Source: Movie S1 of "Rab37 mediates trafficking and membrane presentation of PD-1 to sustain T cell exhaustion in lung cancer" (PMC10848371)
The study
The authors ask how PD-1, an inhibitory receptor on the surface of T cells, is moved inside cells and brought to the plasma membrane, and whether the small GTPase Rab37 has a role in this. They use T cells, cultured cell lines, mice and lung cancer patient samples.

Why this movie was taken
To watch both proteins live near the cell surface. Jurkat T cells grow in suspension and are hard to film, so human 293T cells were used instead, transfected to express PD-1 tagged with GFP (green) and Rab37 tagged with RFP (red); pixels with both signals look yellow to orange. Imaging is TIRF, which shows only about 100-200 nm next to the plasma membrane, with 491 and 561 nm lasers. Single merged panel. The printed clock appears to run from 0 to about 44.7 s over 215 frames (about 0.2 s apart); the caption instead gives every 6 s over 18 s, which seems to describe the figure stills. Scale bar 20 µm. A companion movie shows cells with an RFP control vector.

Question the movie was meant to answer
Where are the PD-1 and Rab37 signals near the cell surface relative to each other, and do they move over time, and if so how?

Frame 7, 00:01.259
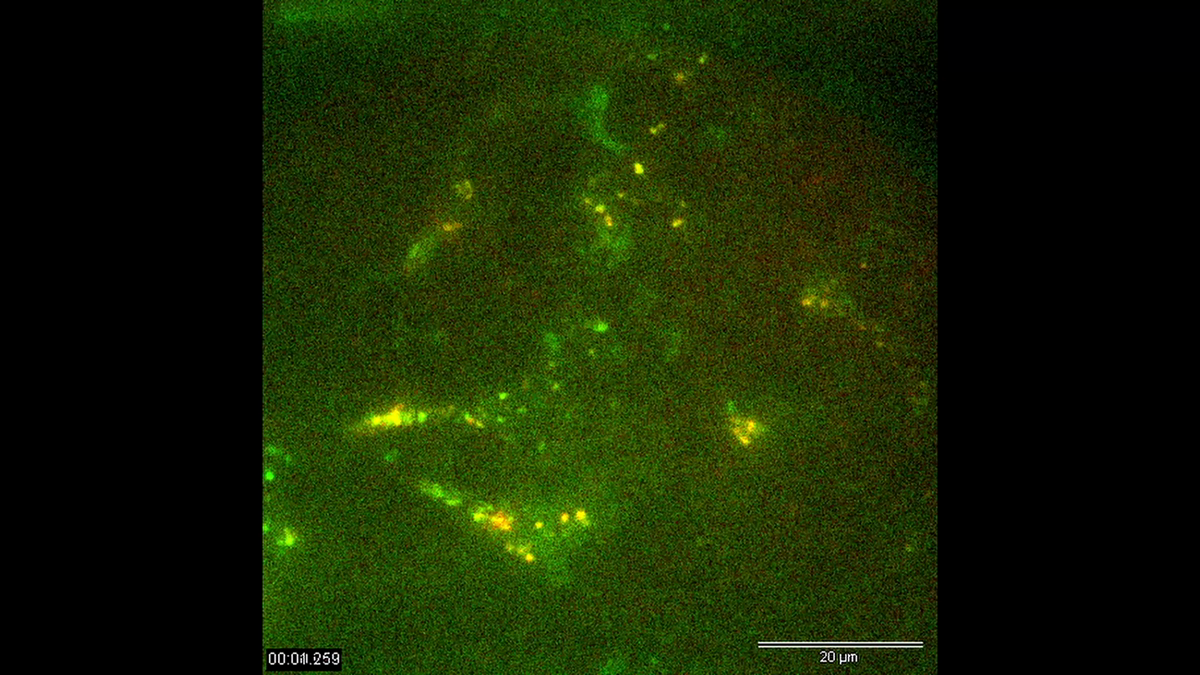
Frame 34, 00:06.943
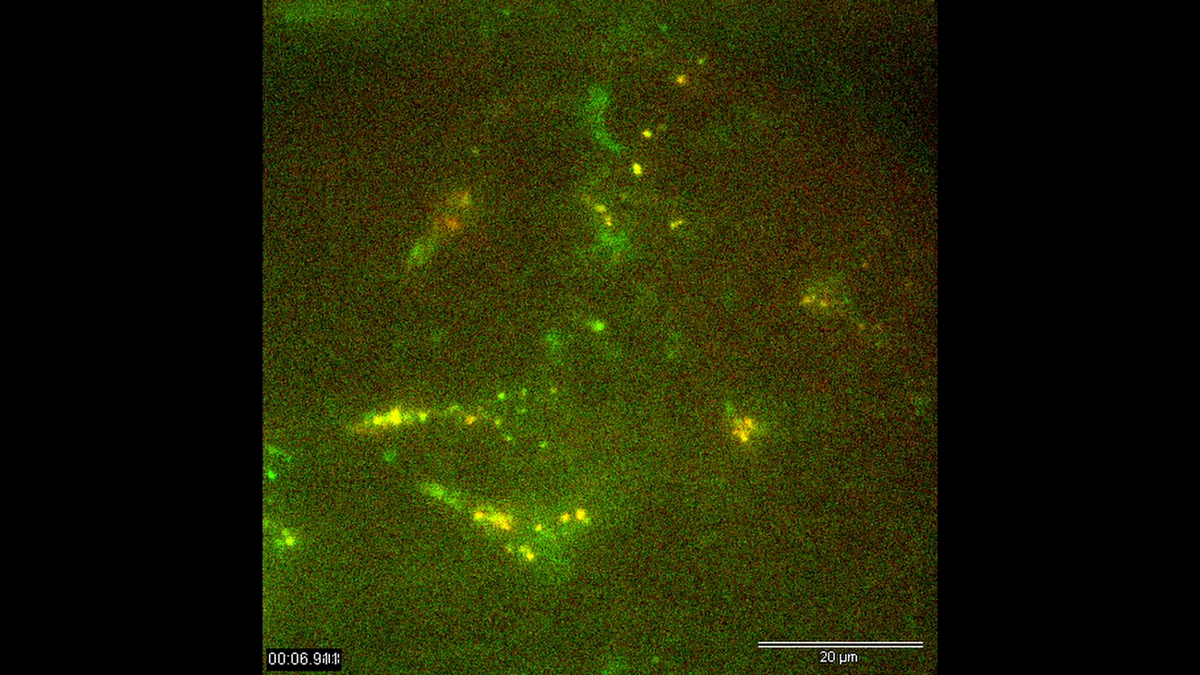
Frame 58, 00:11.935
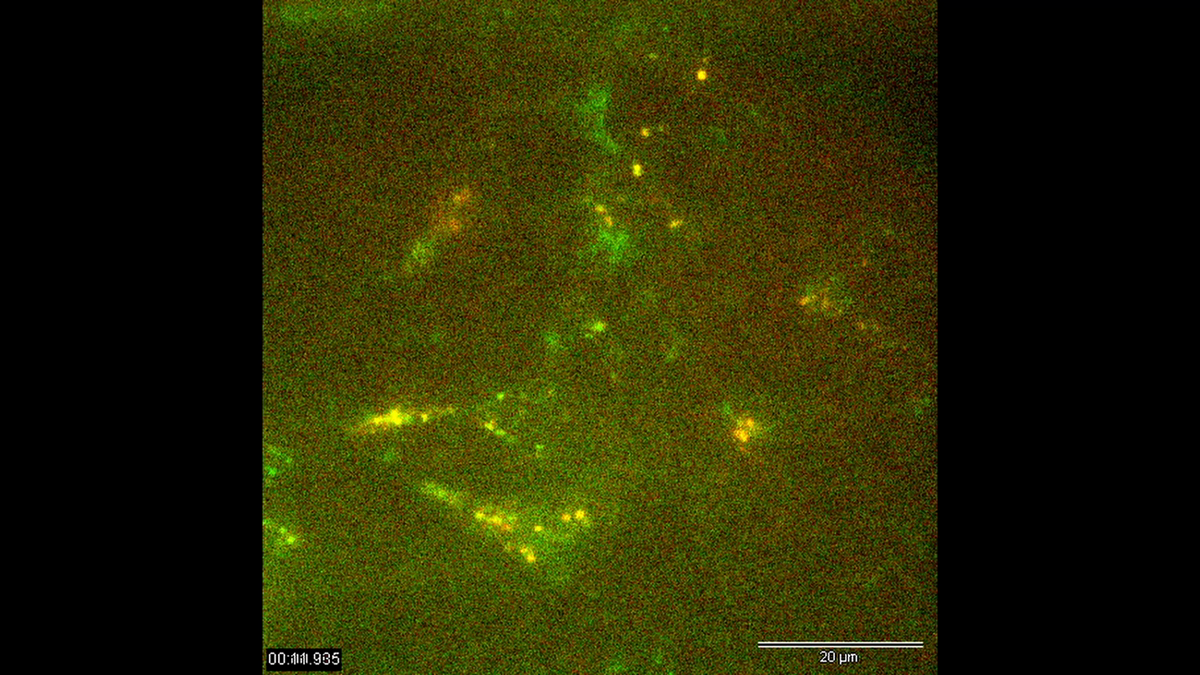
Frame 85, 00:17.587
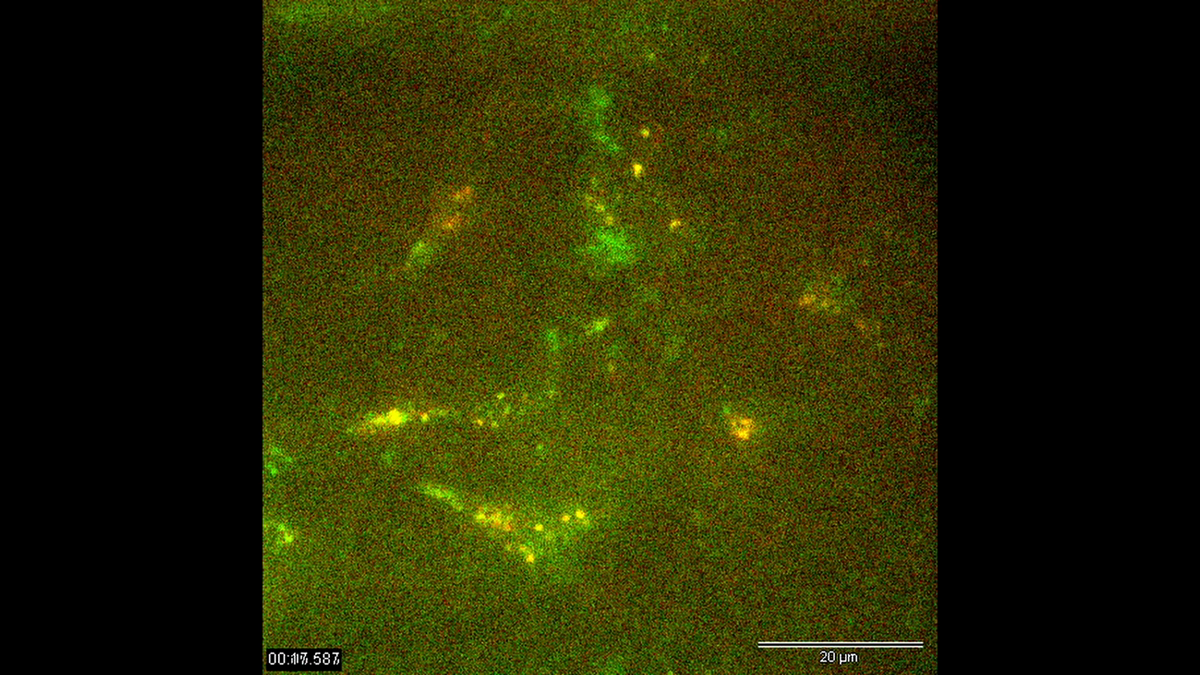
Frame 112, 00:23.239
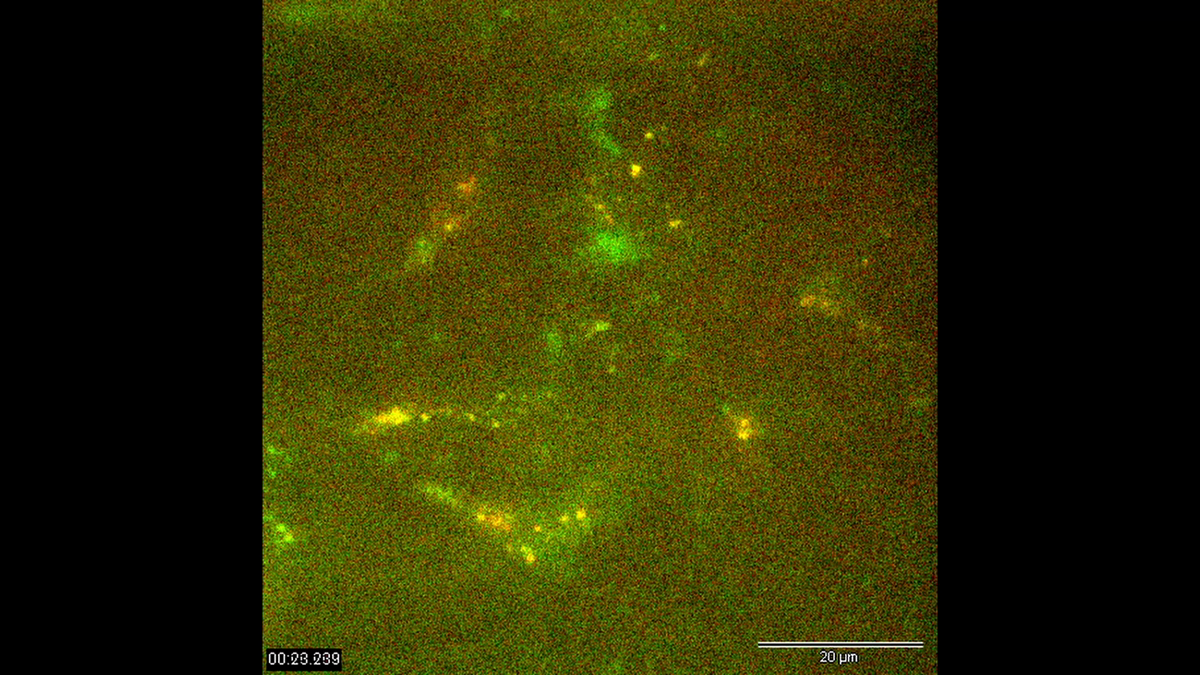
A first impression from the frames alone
A Rab37-poor PD-1 sheet grows smoothly for half a minute and then plateaus, with no visible carrier feeding it. Seen: the patch broadens and brightens steadily from the first seconds to about 32 s, then holds, with little Rab37 signal. The notes measured roughly a tripling in area (about 9 to 28 µm²) and more than a doubling in brightness. The strand-like PD-1 patch close by stays level, so bleaching, display scaling or whole-field focus drift does not easily explain it. No punctum is seen to burst into it. Inference: PD-1 may enter by lateral flow, by many unresolved small vesicles or by a Rab37-independent route. Alternatively, PD-1-bearing ER or ventral membrane may be settling toward the glass, which would be membrane apposition and not trafficking. This is the largest net change of PD-1 near the surface in the movie, and it happens where Rab37 is weakest, whereas the background centres on joint transport.

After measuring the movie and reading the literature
One PD-1 patch brightens; cause undecided
In one filmed spot near the glass, a hazy patch of the receptor PD-1 with little Rab37 signal more than doubled in brightness over about 30 seconds while shifting and stretching, which may be membrane moving toward the glass, though the movie cannot rule out delivery by small vesicles.

What would decide the cause cannot be tested here: the movie has one imaging depth, no membrane or ER marker and no pH-sensitive tag. What follows concerns one patch in one cell area of one movie.

The brightening is real. The core rises 2.3-2.5-fold relative to the level lower strand, with a midpoint at 17.5 s, and stops at about 32 s. Drift is at most a quarter pixel, no frames repeat, and nothing else in the field rises comparably.

Three parts of the description need narrowing. The area triples above a fixed level (8.8 to 29 µm²), but at half its own peak goes only from 14.4 to 16.8 µm². The plateau is confined to the core: the right tongue and outline are still rising 4-5 % per second at the end. And the patch moves: its peak shifts about 1.3 µm, its upper margin recedes, its lower margin advances and the rise comes later to the right.

Rab37 does not rise in proportion: core red goes from 7.9 to 6.5, where 19 would be expected. A small red increase matching the patch, or bleed-through, is possible. If plasma membrane is simply approaching, little Rab37 is expected too, so this is no evidence for a Rab37-independent route.

I favour membrane approach and reshaping at about 50%. The shift, the spatial delay and the smooth exponential-like rise suit it, and about 100 nm of approach would suffice (inference, assumed depth). Several measurements speak against it: the interior brightens with the edge, and 7 of 8 puncta positions beside or above the patch dim, against about 22 of 60 elsewhere. Delivery by many dim vesicles stays open at about 22%: no flash exceeded the control, but injected flashes of peak 80 were found in only 4 of 40, and 37 of 40 only at 120, near a punctum's brightness. Lateral inflow, about 20%, lacks a visible source large enough.

The one control TIRF movie shows no such patch in 24 s; a strong injected patch was found, a weak one largely missed. The confocal movies cannot test it.

The paper tracks puncta only; Fig. 2F-I, Fig. 3, Figs S2 and S3, the Methods and legends do not report the patch. The nearest work I opened reads T-cell TIRF brightness as membrane distance, and another states the density-height ambiguity. What remains new is this single instance, useful mainly as a caution against reading diffuse gain as surface delivery.

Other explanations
1. Delivery by many small or dim vesicles, about 22% (raised). For: smooth rise, little Rab37. My flash filter missed nearly all injected flashes below about the brightness of a punctum, so absence of flashes hardly counts against this. Against: the patch moves and loses its upper margin; core stops rising.
2. Lateral inflow or redistribution within the membrane, about 20%. For: rightward delay. Against: no visible source of enough signal (gain +51, losses -15.5 strand units·µm²), though membrane above the field is unseen.
3. Unloading of neighbouring Rab37/PD-1 puncta, about 5%. For: most nearby puncta dim as the patch brightens. Against: lost signal too small, gradual, both colours.
4. Display scaling, drift, focus or bleaching, about 3%. Against: strand ratio, drift at most 0.25 px, no comparable rise elsewhere.

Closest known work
Nearest opened: PMC4361759, TIRF of T-lymphocyte membrane, where brightness is converted to membrane distance by the exponential field (about 67 nm fluctuations in 1 s). Same: second-scale brightening read as approach. Differs: dye-labelled sub-micron microvilli of landing T cells, not a µm-wide PD-1 patch.
PMC4595625 (opened): says TIRF-based methods of that kind cannot separate rapid density changes from z movement; two-wavelength remedy, EGFR shown.
PMC4493547 (opened): review; receptor-GFP TIRF signal depends on distance to glass.
PMC6115395 (opened passages): same group's Rab37 TIRF, puncta of SFRP1 only.
PMC2794868 (abstract only): acid-pulse pHluorin control for surface insertion.
Left as new: only the single instance, a PD-1 patch in a 293T cell. Searches found no PD-1 patch report, within openly licensed titles and abstracts.

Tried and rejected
Display auto-contrast, drift and repeated frames as cause: rejected. Edge advancing at constant intensity: not seen. Flash search: nothing above control, but an injection test showed it is nearly blind below peak 80, so my earlier use of it against vesicle delivery is withdrawn. The search also gave 18 chance peaks in the static control against 23 in the patch crop. Whole-patch plateau: rejected, the tongue keeps rising. Zero Rab37 change: narrowed to no proportional rise. Dimming of neighbours as support for apposition: withdrawn; it counts against. S2 repeat: none, with limited sensitivity.

